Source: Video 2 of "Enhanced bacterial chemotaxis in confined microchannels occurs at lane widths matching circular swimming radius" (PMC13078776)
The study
The authors film Escherichia coli swimming on the bottom surface of microfluidic lanes of different widths, in a linear gradient of the attractant L-aspartate, and ask how sidewalls affect swimming and chemotaxis.

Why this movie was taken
It is part of the description of how cells move close to a sidewall. Wild-type E. coli HCB1 express mCherry from a plasmid, so cells appear as bright spots on a grey, noisy background. Single panel: a 44-µm-wide lane (lanes are about 160 µm long) seen from above, with the attractant source channel on the right, so up-gradient is to the right (nominally 0.05 µM/µm). A blue circle marks the cell of interest, in the left sidewall region; the authors define left and right looking up-gradient, and the region as within 3 µm of the wall. Wide-field fluorescence, 20× objective, depth of field 3.7 µm. Recordings were made at 20 frames per second; the file has repeated frames, so its playback timing is uncertain. No clock or scale bar.

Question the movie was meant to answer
How does the circled cell move near the sidewall, and does its speed or swimming direction change over time?

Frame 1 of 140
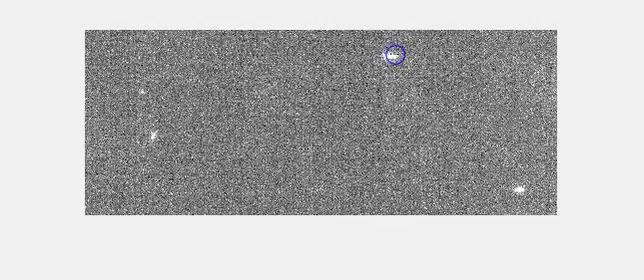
Each E. coli cell here is a rod about 2 µm long, driven by several flagella whose rotary motors run on proton flow. When the motors turn counterclockwise, the filaments bundle and push the cell in a run. When one or more turn clockwise, the bundle loosens and the cell tumbles, leaving in a new direction. Aspartate binding to the Tar receptor lowers CheA kinase activity and so CheY-P, which makes clockwise switching rarer and lengthens up-gradient runs. Near a solid floor, hydrodynamic torque on the counter-rotating body and bundle is known to bend runs into clockwise circles when seen from above [PMC12442700]. A sidewall can interrupt that curve and guide a cell along its length, so the experiment asks how a cell caught there moves.

At the start, mCherry marks a few cells, most of them well separated. The circled cell lies beside the left sidewall, in the up-gradient half of the lane. The signal there is about twice as long as that of any other cell, so it probably holds two cells end to end along the wall, the circled one being the up-gradient member; its own body orientation cannot be read yet. Another cell lies near the opposite wall with its body along the lane axis, as expected for a wall-aligned swimmer, and others are further down-gradient, away from the walls. A single frame cannot tell whether the circled cell is running, tumbling or stuck, or which pole leads.

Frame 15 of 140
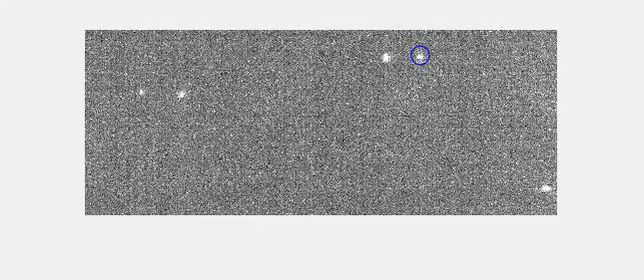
The circled cell is running up-gradient along the left sidewall. It advances about 8 µm in fairly even steps, near 18 µm/s if the 20-per-second recording rate holds, keeps a nearly constant distance from the wall and shows no clear reorientation, so its flagella are probably bundled and turning counterclockwise. It leaves behind the second cell it overlapped at the start, which has hardly moved; that cell may be attached, or idling with little net thrust.

A mid-lane cell covers about twice the distance in the same interval, heading toward the left wall on a path that bends gently right, which fits floor-induced clockwise swimming. The same bias should steer an up-gradient swimmer away from the left wall but into the right one. The circled cell's straight path therefore suggests wall interaction offsets that turn, although the run is still short. The right-wall cell also travels up-gradient at similar speed. Wall drag could slow both, but so could cell-to-cell variation; aspartate's effect cannot be judged from single runs.

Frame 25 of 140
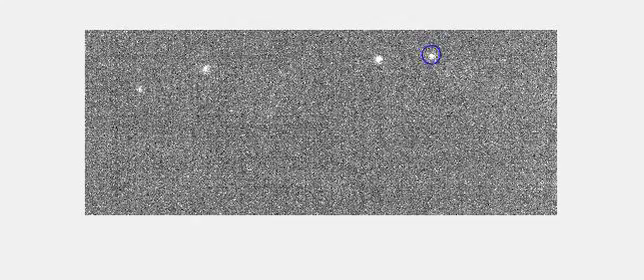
The circled cell continues the same run up-gradient along the left sidewall but slows: it gains a little under 4 µm, about 11 µm/s, against about 18 before. It shows no reversal or drift from the wall, so its flagella are probably still bundled and its motors still turning counterclockwise, with less thrust or more surface drag.

The cell behind it barely moves at first, then travels about a body length down-gradient and slightly away from the wall. A tumble or slow reorientation, followed by a weak run, could explain this, as could release from brief surface adhesion; the flagella are not labelled.

The mid-lane cell covers roughly three times the circled cell's distance. Its path still bends right, turning from steeply wallward toward the lane axis, which supports floor-induced clockwise swimming and helps explain how cells meet this wall at an angle. The right-wall cell leaves the up-gradient end of view still aligned with its wall. That the circled cell slows at an unchanged distance from the wall means wall proximity alone cannot set its speed.

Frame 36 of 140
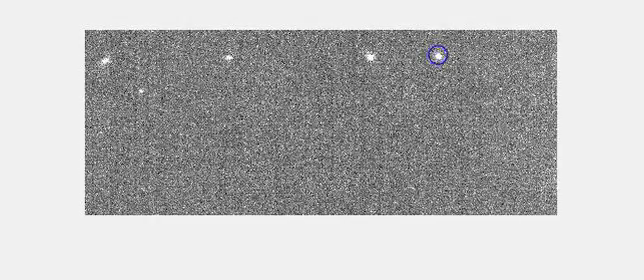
The circled cell keeps running up-gradient along the left wall and slows further, gaining only about one body length, near 6 µm/s or a third of its opening pace, with no visible turn. Its bundle probably still pushes it, but weakly or against more surface drag. The cell behind it travels about as far the opposite way, so a shared fluid flow is unlikely to explain both movements. That cell's path also bends back toward the wall, a right turn for a down-gradient swimmer, making active swimming more likely than passive release.

The former mid-lane cell now shows wall capture. Its oblique approach ends at the same distance from the wall as the circled cell, and its body and path then align up-gradient. The wall probably blocks further approach and turns the body parallel, without needing a tumble. It slows after aligning: a newly arrived cell, still angling wallward, covers about twice its distance over the same frames. This favours wall drag as one cause of slowing, but the circled cell was already at the wall when it slowed, so changes in its own thrust or surface contact probably contribute.

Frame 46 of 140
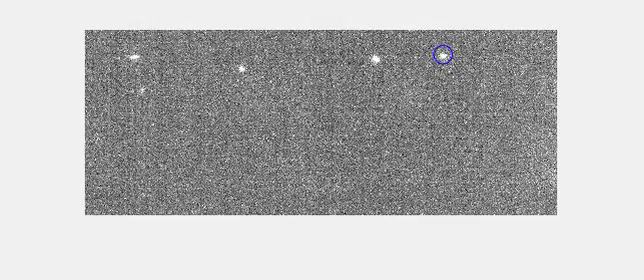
The circled cell keeps running slowly up-gradient along the left wall, gaining only about 1.5 µm without a turn, near 4 µm/s and the slowest yet, while its neighbours show that wall capture has different outcomes. The newly arrived cell aligns with the wall, slows briefly during contact, then runs up-gradient about six times as far as the circled cell over the interval. That weakens my earlier argument for wall drag: low motor output, or closer contact with the floor or wall, better explains the circled cell's slowness.

The former mid-lane cell instead escapes, curving right from the wall into the lane without stopping. This direction fits floor-induced clockwise swimming, but the turn is tight and the cell slows through it, so a small tumble may have helped. The cell just behind the circled one stalls, then moves up-gradient and slightly wallaway, opposite to its earlier run; a tumble or reversal is likely. Wall cells that move at such different speeds, and one that changes direction, are swimming rather than being carried by flow. A faint, nearly stationary cell sits near the down-gradient end, probably attached.

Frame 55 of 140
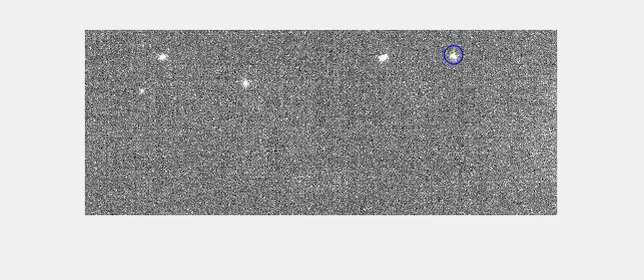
The circled cell continues its up-gradient run along the left wall and recovers from the previous slow stretch. It covers a little over one body length in fairly even steps, at a nearly constant distance from the wall. Its fast wall neighbour also stays straight and aligned but now covers only about two and a half times that distance, down from about six. Because the neighbour's own displacement is similar to before, uneven playback is unlikely to explain the change. The circled cell's flagellar thrust or surface contact probably fluctuated, without a turn.

The escaped cell's path provides the contrast: away from the wall, it keeps bending right, from obliquely up-gradient to almost directly across the lane. This sustained curve strengthens floor-induced clockwise swimming as the cause, while its late slowing and slightly sharper turn leave a brief motor switch possible. The cell behind the circled one moves slowly up-gradient and slightly back toward the wall, so its apparent reversal has become a weak run. The faint cell stays put, probably attached.

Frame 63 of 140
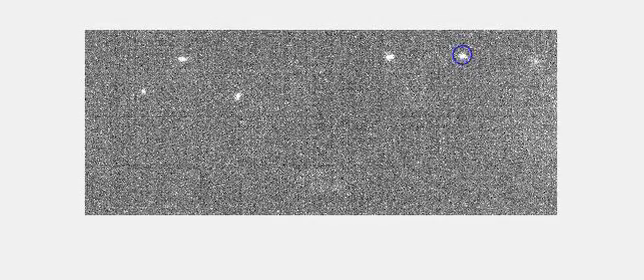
The circled cell keeps running up-gradient along the left wall. It gains slightly more than a body length in small steps, at about the same pace as in the last interval and without turning away, so the faster pace that followed its slow stretch persists. Its bundle is probably intact and still pushing weakly or against surface drag. The cell behind it also creeps up-gradient and falls back slightly.

The escaped cell has now turned past straight-across and heads partly down-gradient, with its path rotating right over several frames. This continuous rotation weakens my suggestion that a motor switch was needed, and fits floor-induced clockwise swimming, which away from a wall can carry a cell down the gradient. The circled cell's straight course contrasts with this, consistent with wall guidance.

The faster wall cell covers about twice the circled cell's distance but shifts slightly wallaway late on, perhaps starting to leave. A faint cell appears near the up-gradient end, probably rising or sinking into the focal plane.

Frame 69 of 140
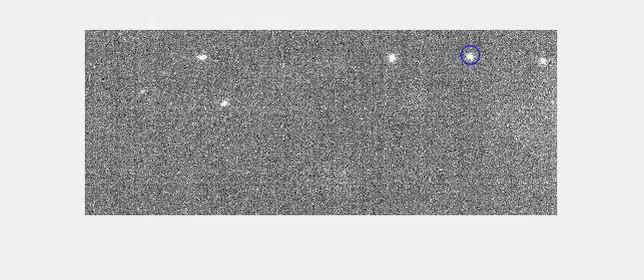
The circled cell holds its slow run up-gradient along the left wall, gaining about one body length with no turn or stall. This is at or slightly above its recent pace, and wall guidance with an intact bundle still fits. The faster wall cell covers about two and a half times that distance and shifts back toward the wall, so I was wrong to read its small outward shift as a possible departure. It probably swims with slight wobble while remaining guided.

The escaped cell now travels mainly down-gradient, its heading having swung further right since it crossed the lane. This extends the floor-induced clockwise arc and shows that hydrodynamics can carry a free swimmer away from attractant without an evident tumble.

The cell behind the circled one hardly advances while its signal becomes less elongated along the lane, perhaps because its body is pivoting or tilting. The faint cell near the up-gradient end brightens as it creeps up-gradient, supporting movement into the focal plane.

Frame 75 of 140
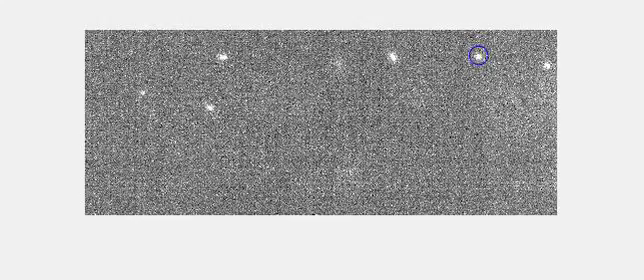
The circled cell continues its up-gradient run along the left wall, gaining about one body length at its recent pace and at a nearly constant distance from the wall. Neither a tumble nor a speed change is visible, so wall guidance with an intact, counterclockwise-turning bundle remains the simplest reading. The faster wall cell again covers about two and a half times that distance without drifting away, which supports guided swimming.

The escaped cell's clockwise arc continues: its path swings from obliquely wallaway to almost straight down-gradient, and its body axis rotates the same way until its leading end tilts back toward the left wall. This gradual rotation favours floor-induced torque over a tumble, and could eventually return the cell to the wall.

The cell behind the circled one makes no net progress while its body axis tilts relative to the wall, consistent with pivoting during transient surface attachment. The cell near the up-gradient end creeps obliquely away from the wall, so proximity alone does not guarantee alignment.

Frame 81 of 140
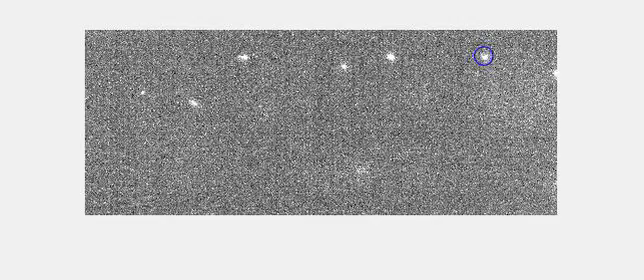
The circled cell still runs up-gradient along the left wall, gaining about one body length without a lasting turn. Its steps look a little shorter late on, and the faster wall cell now covers nearly four times its distance, up from two and a half. Midway, the circle briefly changes style, perhaps flagging a tumble found by tracking. The unchanged heading afterward makes any such event mild: a brief clockwise switch could reduce thrust while the wall limits reorientation, though this is a guess because the flagella are unlabelled.

The escaped cell first swims almost straight down-gradient, then bends right toward the wall, its body tilting with its path. This supports the predicted return leg of floor-induced clockwise swimming.

A previously blurred cell sharpens while drifting up-gradient, so it has probably reached the focal plane near the floor. The up-gradient-end cell leaves view obliquely wallaway. The cell behind the circled one slips slightly down-gradient, favouring loose rather than firm attachment.

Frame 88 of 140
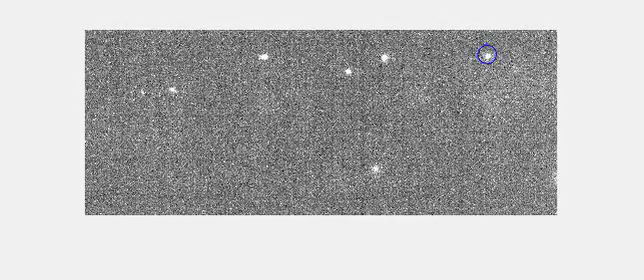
The circled cell slows sharply without turning, right after the moment the circle changed style. It almost stands still at first, then creeps on, gaining less than 1 µm up-gradient along the left wall in all, near 4 µm/s against 13 before the slowing began. The faster wall cell keeps close to its earlier pace and covers about seven times as far, so uneven playback cannot explain the difference. A brief clockwise switch or partial unbundling could cut the thrust this abruptly while the wall holds the heading; closer surface contact is also possible. The timing makes a flagged tumble more likely, though the flagella are not labelled.

The cell behind it moves about one body length down-gradient in steady steps, close to the wall. That makes a weak reversed run more likely than the loose slippage I proposed.

The escaped cell swims about four body lengths obliquely down-gradient and toward the wall, body aligned with its path. Its heading barely bends here, so the floor-induced turn has eased, perhaps because the cell sits slightly higher above the floor. The cell in the opposite half of the lane sharpens further while moving straight up-gradient, supporting arrival near the floor.

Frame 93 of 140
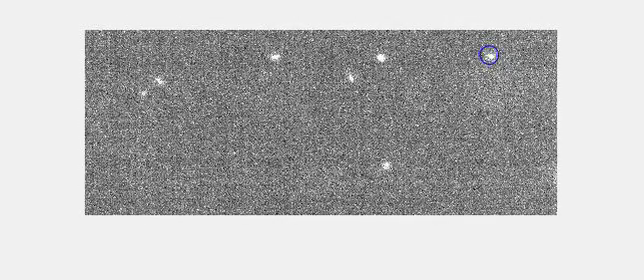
The circled cell keeps creeping up-gradient along the left wall, gaining about half a body length with no turn, near 5 µm/s. The interval is shorter than the last one, and the faster wall cell's steady run covers between four and five times that distance instead of about seven. Any recovery is therefore slight, and low thrust or surface contact still fits better than a lasting reorientation.

The escaped cell resumes its right-hand bend only gently: its heading turns by roughly ten degrees, still more down-gradient than wallward, at its earlier speed. Floor-induced clockwise torque is probably still acting, and is bringing the cell back toward the wall without an evident tumble.

The cell behind the circled one continues weakly down-gradient along the wall. Another cell farther from the wall heads across the lane, faster than before, as its body turns crosswise; its low speed before the turn and its gain after it fit a tumble or slow reorientation followed by a new run. The cell in the opposite half runs up-gradient, nearly straight, so curvature differs among cells, perhaps with height above the floor.

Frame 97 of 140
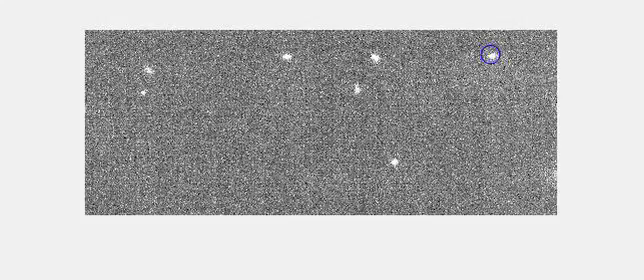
The circled cell is still creeping up-gradient along the left wall at about 4 µm/s. It gains only about a third of a body length because the interval is short; the faster wall cell covers roughly six times as far, as it has since the circled cell slowed. The low pace has now lasted about half a second without a turn, longer than tumbles of E. coli in open liquid usually last, so weak bundle thrust or closer surface contact still fits, with the wall probably holding the heading.

The escaped cell keeps its speed and bends slightly further right, so it now heads about equally down-gradient and toward the wall. The gentle floor-induced turn continues, which suggests that its curvature is uneven, perhaps as cell height varies.

The cell that turned crosswise now runs away from the left wall about as far as the escaped cell travels, so it is swimming rather than only pivoting. The cell behind the circled one continues weakly down-gradient along the wall. Neighbours moving in different directions again argue against flow.

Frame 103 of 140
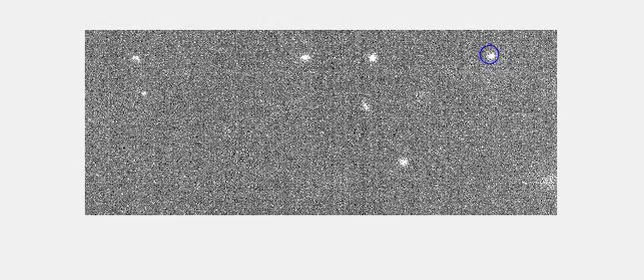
The circled cell has stopped gaining ground at the left wall: over a longer interval than the last, it ends very slightly down-gradient, by a small fraction of a body length. The faster wall cell still advances about two body lengths, so playback is not the cause. Thrust has probably collapsed through unbundling or clockwise switching, or surface contact is holding the body. A reversal may be starting, but the shift is too small to claim one.

The escaped cell completes its return to the left wall. It approaches obliquely, then its path bends left until it runs mostly down-gradient near the wall. That turn opposes the floor-induced bias, so wall contact probably aligned it. For a down-gradient swimmer here, clockwise bias points into the wall and should help retain it, unlike its earlier up-gradient encounter.

The cell behind the circled one slows to a creep down-gradient, while the formerly crosswise cell keeps swimming away from the wall and slightly up-gradient.

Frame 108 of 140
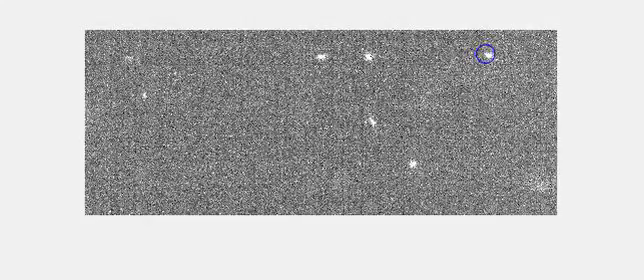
The circled cell now appears to be reversing along the left wall. The slight backward shift I was unwilling to call a reversal continues down-gradient by roughly a third of a body length, mostly late in the interval. The cell neither leaves the wall nor visibly rotates, so a brief clockwise switch and rebundling at the other pole could have reversed thrust while the wall limited reorientation; this is a guess because the flagella are unlabelled. Slippage at a surface contact also remains possible.

The cell behind it creeps down-gradient by a similar amount, but the faster wall cell advances up-gradient nearly two body lengths, arguing against a shared flow. If the circled cell is now swimming down-gradient, the floor-induced clockwise bias would press it into this wall rather than away from it.

The returned cell continues more slowly down-gradient along the wall while its mCherry signal fades, so it is probably lifting out of focus. The formerly crosswise cell keeps running away from the wall.

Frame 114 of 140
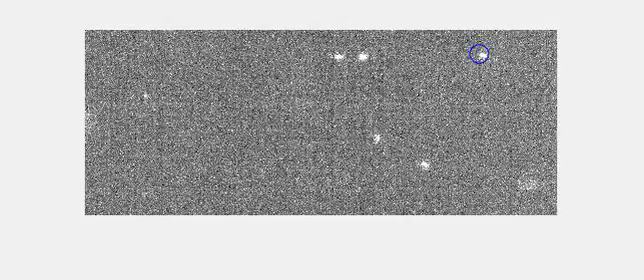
The circled cell is now swimming down-gradient along the left wall, which makes the reversal I suggested firmer. It covers about three quarters of a body length, with larger steps later on and no clear change in distance from the wall, so slippage at a surface contact is a weaker explanation. Brief clockwise motor rotation followed by rebundling at the opposite pole could reverse thrust without turning the body around, but flagella and poles are unlabelled. Its new pace is close to its earlier slow up-gradient pace, so the direction has changed more than the speed.

The cell behind it also creeps down-gradient and realigns with the wall, while the faster wall cell advances two body lengths up-gradient toward it. The gap between those two halves, but they have not met.

The formerly crosswise cell bends right until it swims almost straight across the lane, again fitting floor-induced clockwise swimming. The returned cell's signal disappears within the view, supporting my guess that it left the focal plane.

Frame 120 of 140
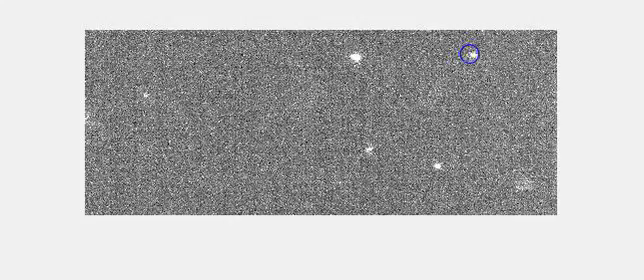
The circled cell has settled into a down-gradient run along the left wall. It covers about 3 µm in fairly even steps, near 16 µm/s, faster than in the last interval and above most of its up-gradient run, without leaving the wall. Sustained travel like this makes slippage at a surface contact unlikely and suggests thrust has recovered in the opposite direction, probably through a rebundled set of flagella. Floor-induced clockwise torque should now press the cell into this wall.

The faster wall cell, swimming up-gradient, meets the cell creeping down-gradient along the same wall, and their mCherry signals merge into one compact spot. The merged spot holds its place, but that alone does not show a jam: at their speeds before contact the two cells should lie on top of one another just now. They may be passing at slightly different heights or wall distances, unresolved here, or may have stopped each other.

The formerly crosswise cell bends further right, from straight across the lane to obliquely down-gradient, continuing its floor-induced arc. The cell in the opposite half still runs straight up-gradient, so a common flow cannot explain the circled cell's reversal.

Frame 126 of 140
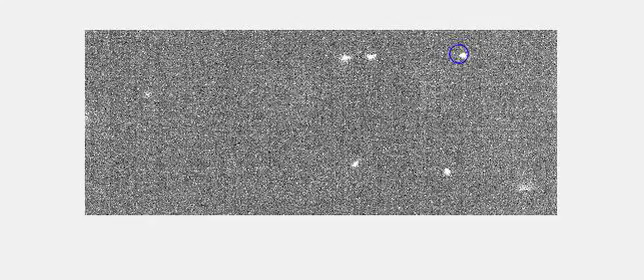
The circled cell continues its down-gradient run along the left wall, covering slightly more than a body length at about its last pace, near 16 µm/s, with its distance from the wall unchanged. The sustained reverse run supports recovered thrust with wall guidance; floor-induced torque toward this wall may help retain it.

The two cells that met nearby now separate: their merged mCherry signal elongates along the wall, then splits as one cell moves up-gradient and the other down-gradient. Both emerge where their earlier speeds would have carried them, so the meeting did not delay either one. Passing best fits, probably with a small offset in height or wall distance. The cell that emerges up-gradient also has the slender signal of the fast cell, and the down-gradient one the broader signal of the slow cell, which makes a rebound with reversals unlikely.

The cell in the opposite half shifts from straight up-gradient travel to an oblique path toward the right wall, fitting floor-induced clockwise swimming. The formerly crosswise cell stays oblique down-gradient, but its right-hand bend pauses and may even slightly reverse, so curvature again looks uneven.

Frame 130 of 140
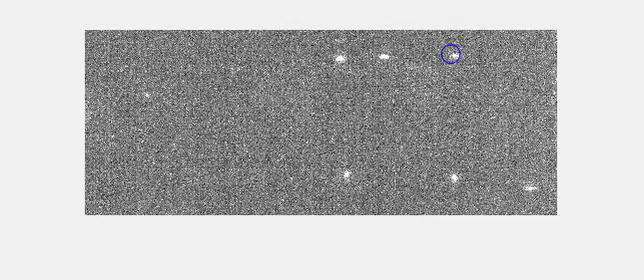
The circled cell keeps running down-gradient along the left wall and seems to speed up. It covers about one body length in a shorter interval than the last, in fairly even steps and without leaving the wall. The up-gradient cell emerging from the encounter covers only about one and a half times that distance, so uneven playback is unlikely to explain the gain. Stronger thrust after rebundling, or less surface drag, probably does.

The two cells that met keep separating, one fast up-gradient and the other slowly down-gradient. These speeds match the pair before contact, which strengthens passing over a double rebound. The circled cell and the up-gradient cell now approach each other along the same wall.

The formerly crosswise cell runs nearly straight, obliquely down-gradient toward the right wall, so its clockwise bend remains paused. The cell in the opposite half also nears that wall, but up-gradient. Ahead of it, a wall-aligned cell sharpens while creeping up-gradient, probably entering the focal plane.

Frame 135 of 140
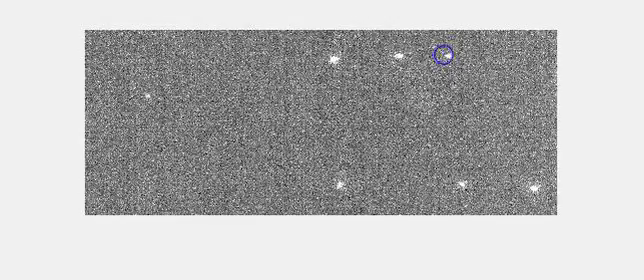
The circled cell keeps swimming down-gradient along the left wall, covering about three quarters of a body length at an unchanged distance from it. Over the same frames, the cell approaching it up-gradient moves at least twice as far, up from about one and a half times, so the speed gain I reported was brief at best. Its pace is again close to the faster part of its up-gradient run, favouring a rebundled flagellar set with recovered thrust. The wall still holds the heading, and the two cells close their gap without meeting.

The other cell from the earlier encounter recedes down-gradient at a speed similar to the circled cell's, again consistent with passing.

The formerly crosswise cell keeps an oblique path toward the right wall and down-gradient; its heading wavers by about ten degrees without a net turn, so its clockwise bend has not clearly resumed. The opposite-half cell nears that wall obliquely up-gradient without yet aligning. Ahead of it, the wall cell brightens and looks less elongated while creeping up-gradient, probably settling into focus or changing tilt.

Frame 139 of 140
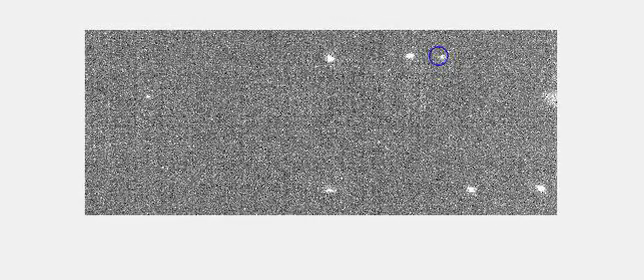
The circled cell keeps swimming down-gradient along the left wall, gaining a little under 2 µm without turning or leaving it. The up-gradient cell covers about twice that distance, so their gap shrinks but they do not meet. The circled cell's mCherry signal weakens, perhaps from slight lifting or tilting. Overall, it starts up-gradient at about 18 µm/s, slows to about 4, recovers to about 13, slows again to a halt, then reverses and builds up to 13–18 µm/s while staying beside the wall. The first slowing ended in a recovery and the second in a reversal, so slowing alone does not commit a cell to turn back. Brief clockwise switching and rebundling at the other pole remain the best guess; one reversal cannot show whether aspartate sensing influenced it.

The formerly crosswise cell reaches the right wall, moving obliquely at first and then mostly down-gradient as its body aligns with the wall. Wall contact and floor-induced torque both favour that turn, but continued clockwise bias should now steer it back into the lane. The opposite-half cell reaches a similar wall distance travelling up-gradient, where the same bias should press it against the wall. A blurred cell enters mid-lane from the up-gradient end, probably above focus.

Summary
*E. coli* swims by pushing with a flagellar bundle. Brief clockwise motor switching interrupts runs, and aspartate sensed through Tar lowers its frequency. Near a floor, hydrodynamic torque is known to bend runs clockwise seen from above [PMC12442700]; here a sidewall also guides cells.

The circled cell followed the left wall up-gradient in an uneven run (frames 1–81). It slowed through frames 15–46, recovered by 55, slowed sharply after 81 and halted at 97–103. It then reversed and ran down-gradient beside the wall to frame 139. Probably its motors switched briefly and the bundle re-formed at the other pole, but flagella are unlabelled.

A captured neighbour left this wall by frame 46, curved clockwise and returned at 103. Another slow wall cell and the fast up-gradient cell merged optically at 118–120 and were apart again by 123. The formerly crosswise cell reached the right wall and aligned by 139. Opposite motions of neighbouring swimmers argue against flow.

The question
The circled cell stayed at a nearly constant distance from the left sidewall while both speed and direction changed. Taking 20 recorded images per second and the lane width as scale, it ran up-gradient at about 18 µm/s (frames 1–15), 11 (15–25), 6 (25–36) and 4 (36–46), recovered to 11–13 (46–75), then fell to 4–5 (81–97) and zero (97–103). It reversed (103–114) and ran down-gradient at 13–18 µm/s (114–139).

The reverse run is therefore as fast as the better parts of the forward run. Some recorded images are missing early in the file, but the fast wall cell shows that the file keeps a steady pace, so playback does not create these changes.

The movie answers the descriptive question clearly for this cell. It does not show the cause or any effect of aspartate.

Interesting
1. The circled cell slowed twice: once it recovered its course, once it reversed, never leaving the wall. The second slowing set in around the moment the circle changed style (78–80), perhaps a flagged tumble, but reversal came about 20 frames later. Confinement may turn a tumble into a reversal by limiting rotation. In another movie of this set, one slow left-wall cell also reversed several times over about 50 s without leaving, so this is not unique. A motor switch may not be needed: jammed cells lacking *cheY* also reverse in swarms [PMC7326100]. Label flagella and one pole, and compare reversal rates near and away from walls, including in *cheY* mutants.

2. One cell escaped the left wall swimming up-gradient, then returned and aligned down-gradient (36–103). Clockwise torque may make retention depend on wall side and travel direction. The arc is clear, but the up-gradient circled and fast cells stayed, so the rule is uncertain. Measure dwell times by wall and direction, without a gradient and with *cheY* mutants.

3. Two wall cells met, merged optically and separated (115–123) where their earlier speeds predicted, each keeping its own signal width. They almost certainly passed, so opposing traffic need not jam. Two-colour strains and three-dimensional tracking would settle it.

